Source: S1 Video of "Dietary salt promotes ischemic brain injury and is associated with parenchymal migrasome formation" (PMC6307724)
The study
The authors test how a high-salt diet affects experimental stroke in mice, and use cultured cells to ask how sodium chloride acts on glia, the non-neuronal cells of the brain.

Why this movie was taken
It is the cell culture test of salt on live microglia and astrocytes together. The cells are a primary co-culture from brains of 1–5-day-old C57BL/6 mouse pups, filmed on a Zeiss AxioVert microscope. It is a single-panel, greyscale, contrast-enhanced time-lapse with no fluorescent marker described. The coloured outlines were drawn by the authors: green marks a microglia cell, red marks astrocytes. A box around the green-marked cell marks the region of interest. The first 30 min are under normal conditions, then 20 mM sodium chloride is added to the medium. The printed clock (h:min:s) runs from 00:00:00 to about 03:28:29. The last frame is darkened, apparently by a video fade-out. Scale bar 50 µm.

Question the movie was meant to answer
Do the marked cells and the space around them change after salt is added, and if so how, when and where?

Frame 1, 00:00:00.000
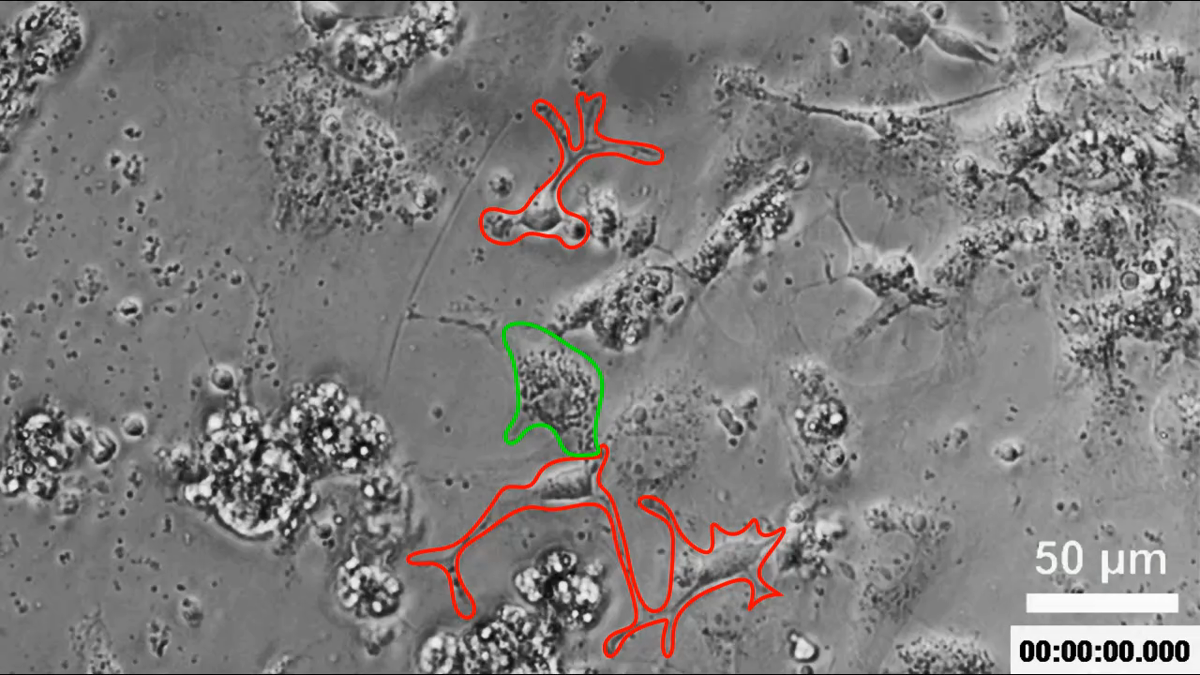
Microglia and astrocytes share this dish from newborn mouse brain, and at time zero they sit in normal medium, before any added salt. Microglia are the brain's resident immune cells, which crawl, probe their surroundings and engulf debris. Astrocytes buffer ions and transmitters and, in the intact brain, extend processes to synapses and blood vessels.

The marked microglia is spread flat, roughly 30 by 40 µm, with a granule-packed body and thinner margins, and it abuts an astrocyte at its lower edge. The granules are probably lysosomes and phagocytic vesicles. The marked astrocytes have small bodies and long, branched processes, so the cells begin attached and extended. Nearby rounded cells are crowded with refractile vacuoles, perhaps loaded phagocytes or degenerating cells, so the culture is not uniformly healthy. Without a fluorescent marker, identity rests on shape and the authors' outlines.

Adding 20 mM NaCl should raise osmolarity by nearly 40 mOsm/L, about an eighth above typical medium. Water would leave the cells within minutes, and many cells then recover volume by importing ions. Sodium may also alter adhesion, the cytoskeleton or inflammatory signalling over hours. The first 30 minutes supply the baseline: normal crawling must be separated from salt-induced shrinkage, retraction or widening gaps between cells.

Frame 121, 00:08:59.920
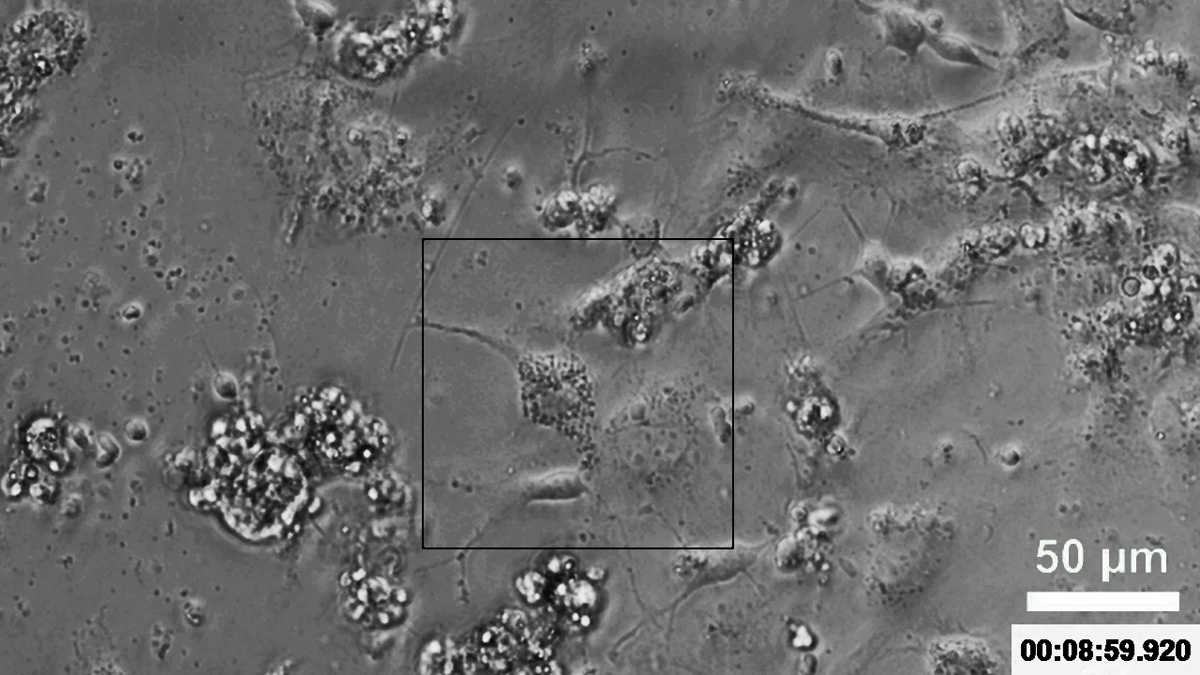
The glia are already remodelling in normal medium, so this movement is baseline behaviour rather than a response to salt. The marked microglia stays in place, and a tapering tail of granules still reaches the astrocyte below, so the contact persists. At its opposite corner, a thin strand that at 3 minutes ran past the cell now joins its margin as a thicker, continuous process. The microglia has probably extended along the strand or pulled it in through actin-driven probing, though the strand could belong to another cell.

The vacuolated cells move more. One shifts roughly 10 µm over the upper astrocyte's body, hiding it, while the far end of the elongated chain above the microglia draws in and rounds up. Because the neighbouring cells hold position, this is not stage drift. Such movement favours live, loaded phagocytes over passive debris, at least for these cells. The astrocytes' long processes remain extended where visible, so later retraction or new gaps must exceed this background motility to implicate salt.

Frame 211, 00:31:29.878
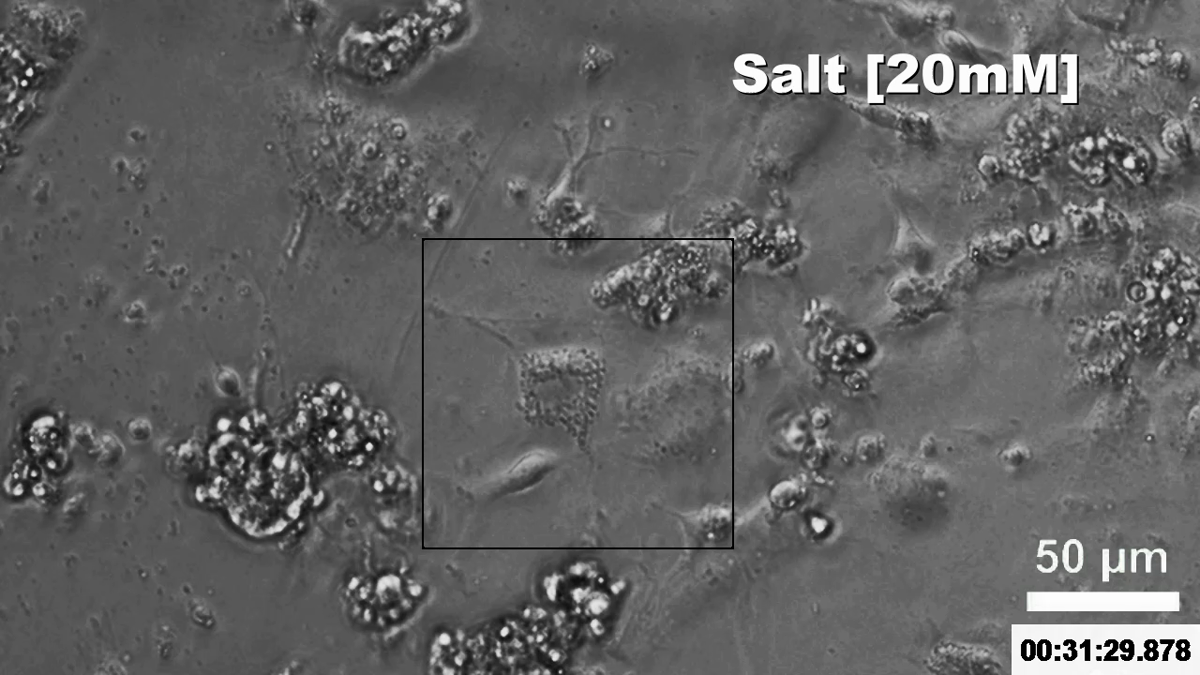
The glia keep moving through the end of the baseline, and the biggest event comes before salt. Between about 10 and 14 minutes the free margin of a flat sheet, below and to the right of the microglia, springs back, baring substrate and carrying a rounded cell about 15 µm in three minutes. Tension outlasting adhesion probably drove it, so sudden detachment does not require added salt. A broad flat cell beside it gradually draws in.

The salt label is on by 27 minutes, so exposure has lasted at most about 6 minutes, or under 2 if salt went in at 30. The microglia had broadened before the label appeared, its lower tail shortening while its granules spread around a clearer centre, probably the nucleus. It does not visibly shrink afterwards, so any osmotic water loss is too small to see here.

The astrocyte below tilts and shifts roughly 10 µm away from the tail, mostly after 20 minutes, opening a small gap where they had met. Near the upper astrocyte, a vacuolated cell rounds up before salt, uncovering the astrocyte's body. Thin processes fade as focus drifts, so their loss is not proof of retraction.

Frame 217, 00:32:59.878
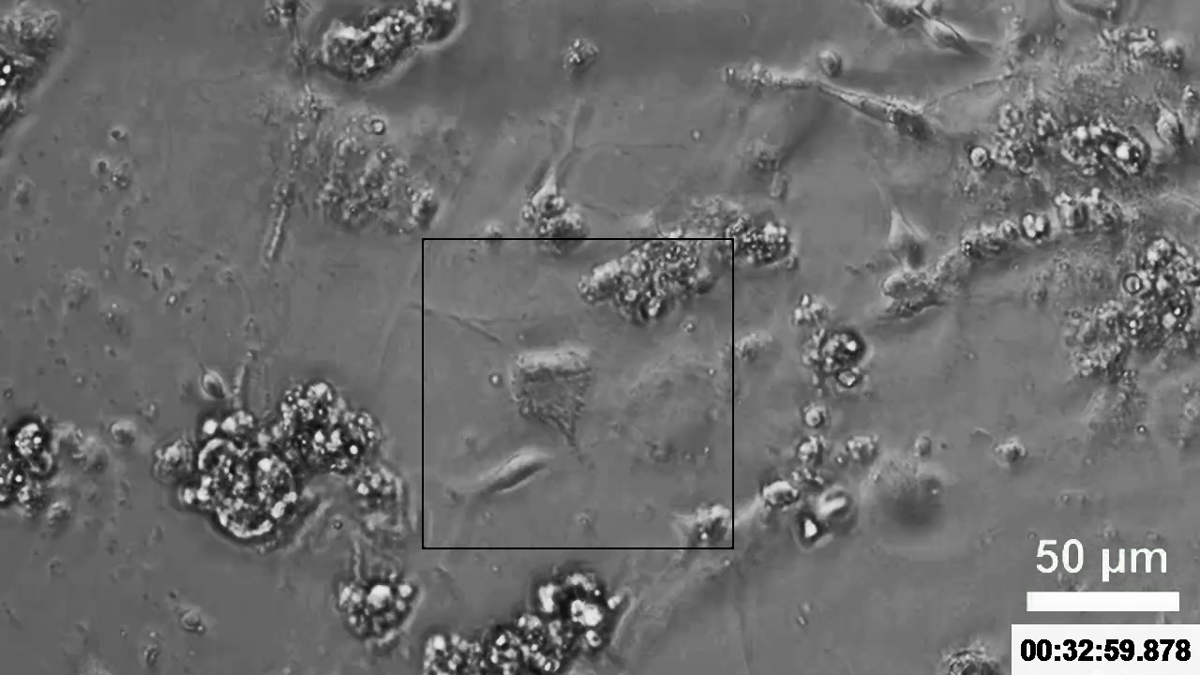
The glia hold their shapes through this interval, with no clear response to salt. Most cells shift together by up to about 6 µm and focus changes too, so this is mainly movement of the dish or optics rather than migration. The jolt may mark the actual pipetting of NaCl, in which case the salt label came up early and true exposure could be under 90 seconds, shorter than the 6-minute limit I gave before.

The microglia keeps its footprint, its lower tail and its gap from the astrocyte below. Its upper margin looks ridged and its granules less ring-like, while the strand at its upper corner no longer clearly joins it. A brief osmotic loss of water could thin the cell without moving its attached edges, but refocusing could give the same appearance. The astrocyte below looks narrower and sharper, with the same ambiguity. A salt effect would have to persist once focus settles.

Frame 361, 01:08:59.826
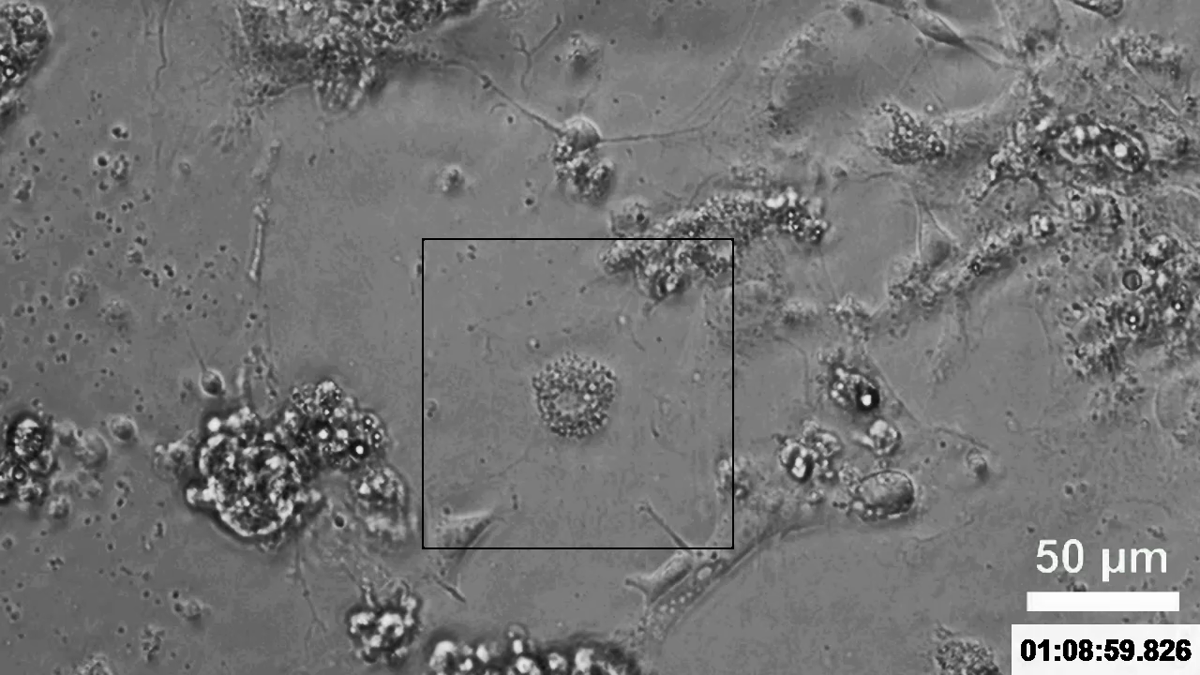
The glia let go of one another during the first half hour of salt, mostly in sudden steps, leaving the marked microglia isolated. The astrocyte below first stretches back and touches the microglia's lower edge at 42 to 45 minutes. By 48 it has broken away and drawn up short, and by 51 it lies roughly 25 µm off, well beyond its 10 µm baseline shift. On the microglia's right, a thin, flat cell, perhaps an astrocyte, pulls its near edge away between 42 and 45 minutes and keeps withdrawing, opening bare substrate. Farther off, a flat granular cell slides about 30 µm between 58 and 63 minutes as fine strands below it vanish. The upper astrocyte, in contrast, holds two long processes.

The microglia then loses its corner and tail and rounds into a disc about 28 µm across by 69 minutes, its granules ringing a clear centre. Its granule-filled area falls by about a fifth as these extensions are drawn in, so this looks like lost polarity more than water loss or death.

Water loss should start within minutes, whereas these releases begin about ten minutes or more into salt, so actomyosin contraction or weakened adhesion is likelier. The timing fits salt, but a similar release occurred before it.

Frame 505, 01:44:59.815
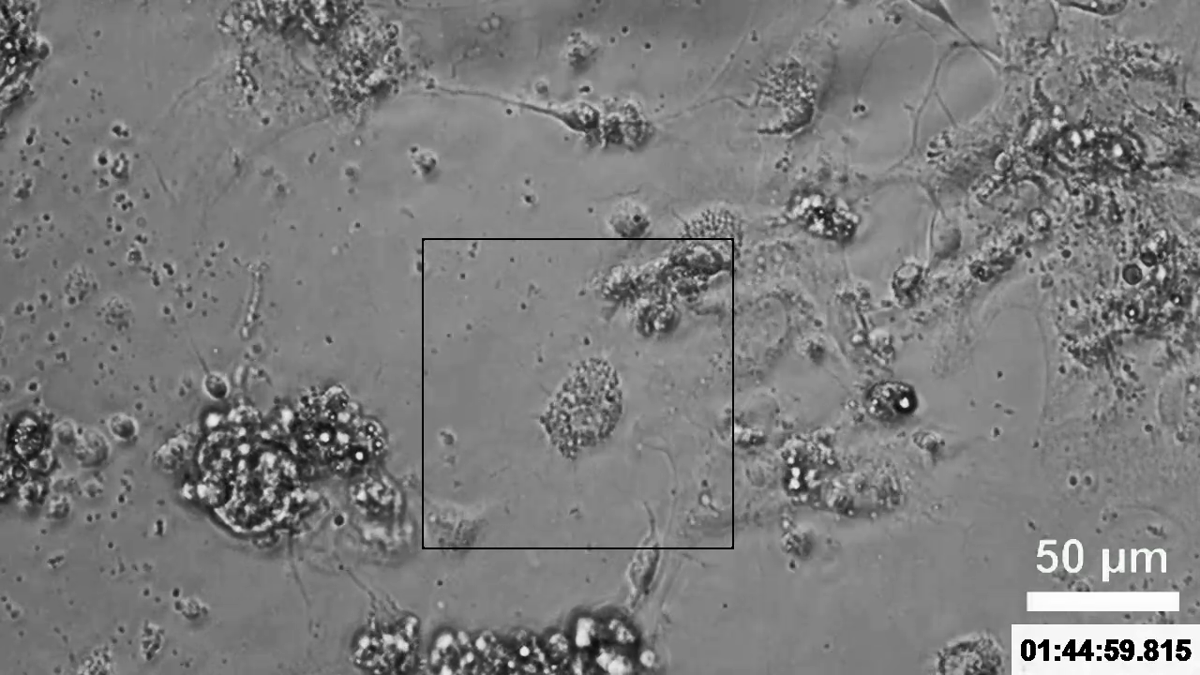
The glia stay motile through more than an hour of salt, while two outlined astrocytes below the microglia change separately. The one that had touched the microglia remains withdrawn as a small granular fan. Its neighbour to the right draws in from a branched polygon to a narrow spindle with a body about 25 µm long, still holding a thin extension toward the microglia. Beside that spindle, the sheet's curved free edge, which runs to the vacuolated cells farther right, loses its sharp outline from about 97 minutes. The edge may be thinning or slackening, though fading focus could contribute.

The microglia regains some polarity: its disc becomes an oval about 33 µm long with a pointed lower edge, and its granules fill the clear centre. The rounding I described was therefore reversible, and the cell remains isolated without obvious shrinkage.

The vacuolated chain above splits by 81 minutes as one end cell moves off. Farther up, a granular cell, probably microglial, crawls about 30 µm in 18 minutes, spreading into a fan. Salt has not blocked actin-driven migration, so these separations could reflect active crawling as well as weakened adhesion.

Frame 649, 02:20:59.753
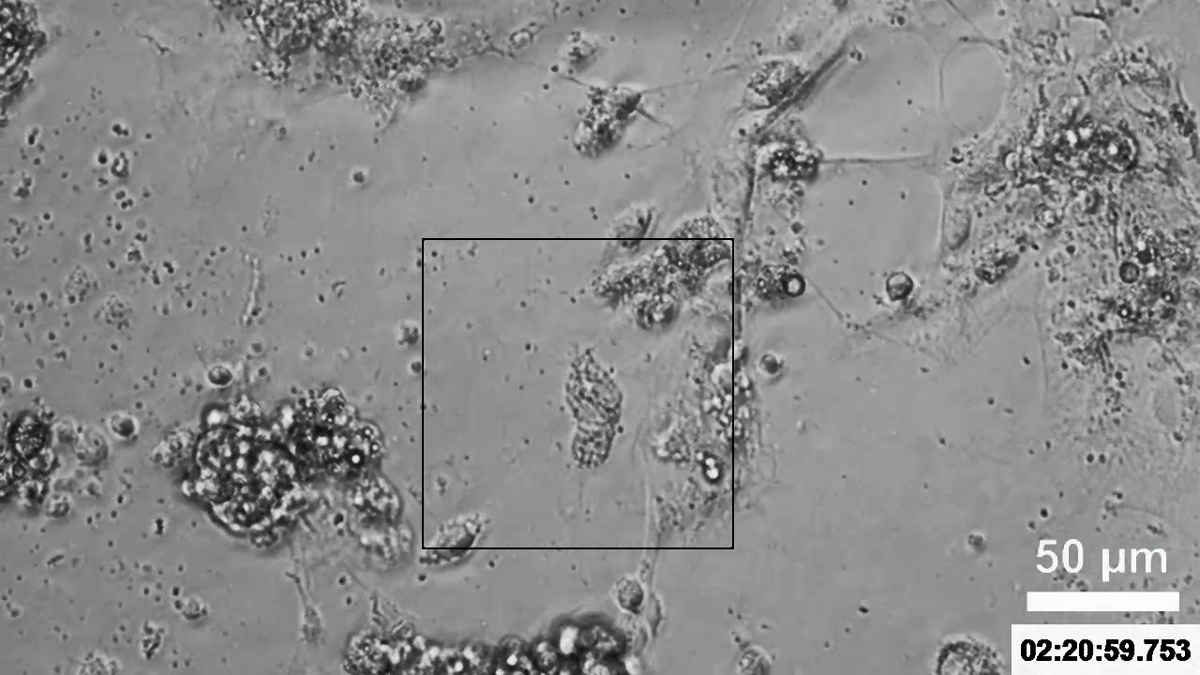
The glial sheet to the microglia's right gives way abruptly between 108 and 111 minutes, recoiling into a narrow cord. Several vacuolated cells move together, one by about 35 µm in three minutes, while the substrate behind them is left bare. Such coordinated speed suggests attachments failed and stored actomyosin tension pulled the sheet in, carrying its passengers. The cord then draws slowly into a thinner, straighter strand, and a process to the cells farther right is pulled taut.

The recoil brings cells to within about 10 µm of the microglia, so its isolation on that side is partly reversed. The microglia reshapes gradually, from an oval to a waisted form about 39 by 18 µm, while its granule-filled area stays nearly constant, so it is elongating rather than shrinking.

The astrocytes respond differently. The spindle below rounds into a ball about 12 µm wide between about 106 and 111 minutes, as the sheet recoils beside it. The one at lower left re-extends to about 33 µm by 129 minutes, then shortens, and the upper one keeps thin processes on both sides. Salt may lower the threshold for detachment, but it does not make every astrocyte retract.

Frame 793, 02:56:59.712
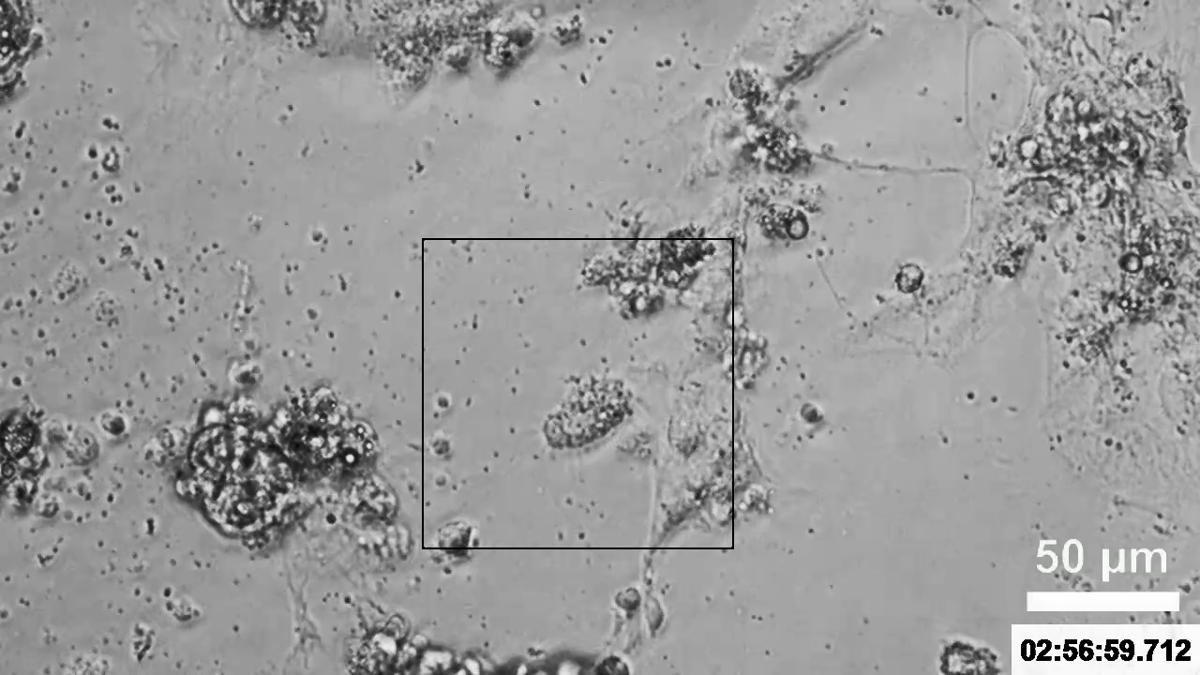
The glia keep rearranging in salt, some gradually and one by sudden release. The marked microglia loses its waist, broadens around a clear centre by 165 minutes, then forms a tilted oval about 30 by 20 µm. It barely travels, so it is swinging its long axis through local protrusion and retraction. This repeats the earlier reversible rounding, with a granule-filled area close to that of the 69-minute disc. From about 153 minutes, granular material from the sheet beside it nearly touches its edge, so the gap there has largely closed.

The upper outlined astrocyte, with its vacuolated companion, loses its process toward the cord at about 162 to 168 minutes and is then drawn roughly 28 µm between 165 and 171 minutes toward the granular cluster that held its opposite process. When one anchor fails, the tension in the other probably wins. The taut process to the right of the cord becomes longer, thinner and kinked. The astrocyte at lower left rounds up, losing its elongated form, while the one beneath the cord stays a ball next to a separate leaf-shaped cell.

Salt is therefore not simply widening every space, and without a control its contribution stays unproven.

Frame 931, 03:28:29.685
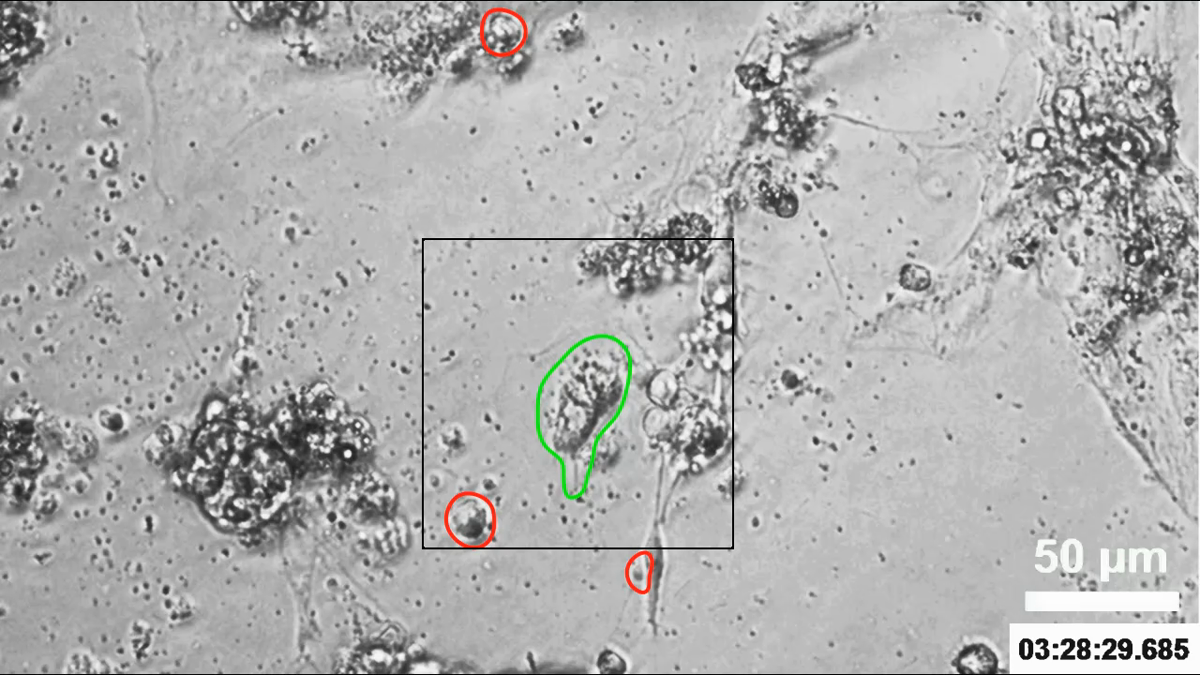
The glia finish in a more retracted state, as two sheets contract almost together. At 193 to 195 minutes the distant sheet draws its margin into a straight edge, and at 195 to 197 the flat, granular part beside the microglia gathers into a tense, beaded cord while clear spheres about 10 µm wide balloon out toward the microglia. Contraction could squeeze fluid into such blebs. They persist to the end, whereas ordinary blebs usually retract within minutes, so membrane damage or early death is possible. Similar clear swellings appear on the upper astrocyte by about 202 minutes and near the upper chain soon after, so the change is not confined to one sheet. Swelling is also not what direct osmotic water loss predicts.

The microglia turns its granular body more upright. The authors' outline adds thin margins and a tail, about 53 by 30 µm overall and close to the area they first drew.

The three outlined astrocyte bodies are small. The upper and lower-left ones are rounded. The lowest is less certain: near 183 minutes the rounded astrocyte there overlies its leaf-shaped neighbour, which lengthens into a spindle, and the outlined body lies beside it. Retraction fits delayed salt stress, but without a control causation remains unproven.

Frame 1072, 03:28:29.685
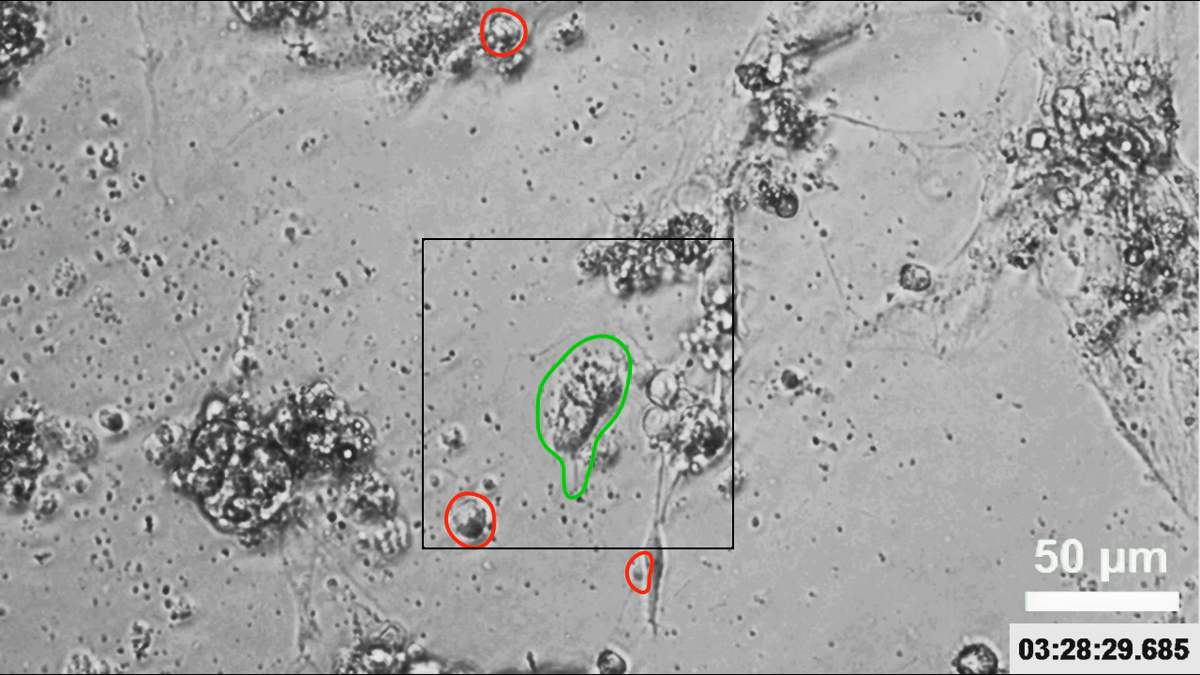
The glia show no further change because no biological time passes: the clock stays at 03:28:29 and every cell, granule and bleb keeps its place, so this is a held final image and the slight darkening is a video fade, not a loss of cell contrast. The clear spheres beside the microglia have therefore been followed for only about 10 to 15 minutes. That is long for an ordinary bleb but too short to show whether they would be reabsorbed or the membrane was failing.

The final state, about three hours into salt, is a microglia that is still attached and polarised, with a tail, and outlined astrocytes that are compact. The neighbouring sheet has been drawn into a cord. The changes came over tens of minutes to hours, with abrupt releases, which points to adhesion and contractility more than to immediate osmotic shrinkage. Whether sodium, osmolarity or the culture's own decline drove them cannot be decided here without an untreated or osmotically matched dish.

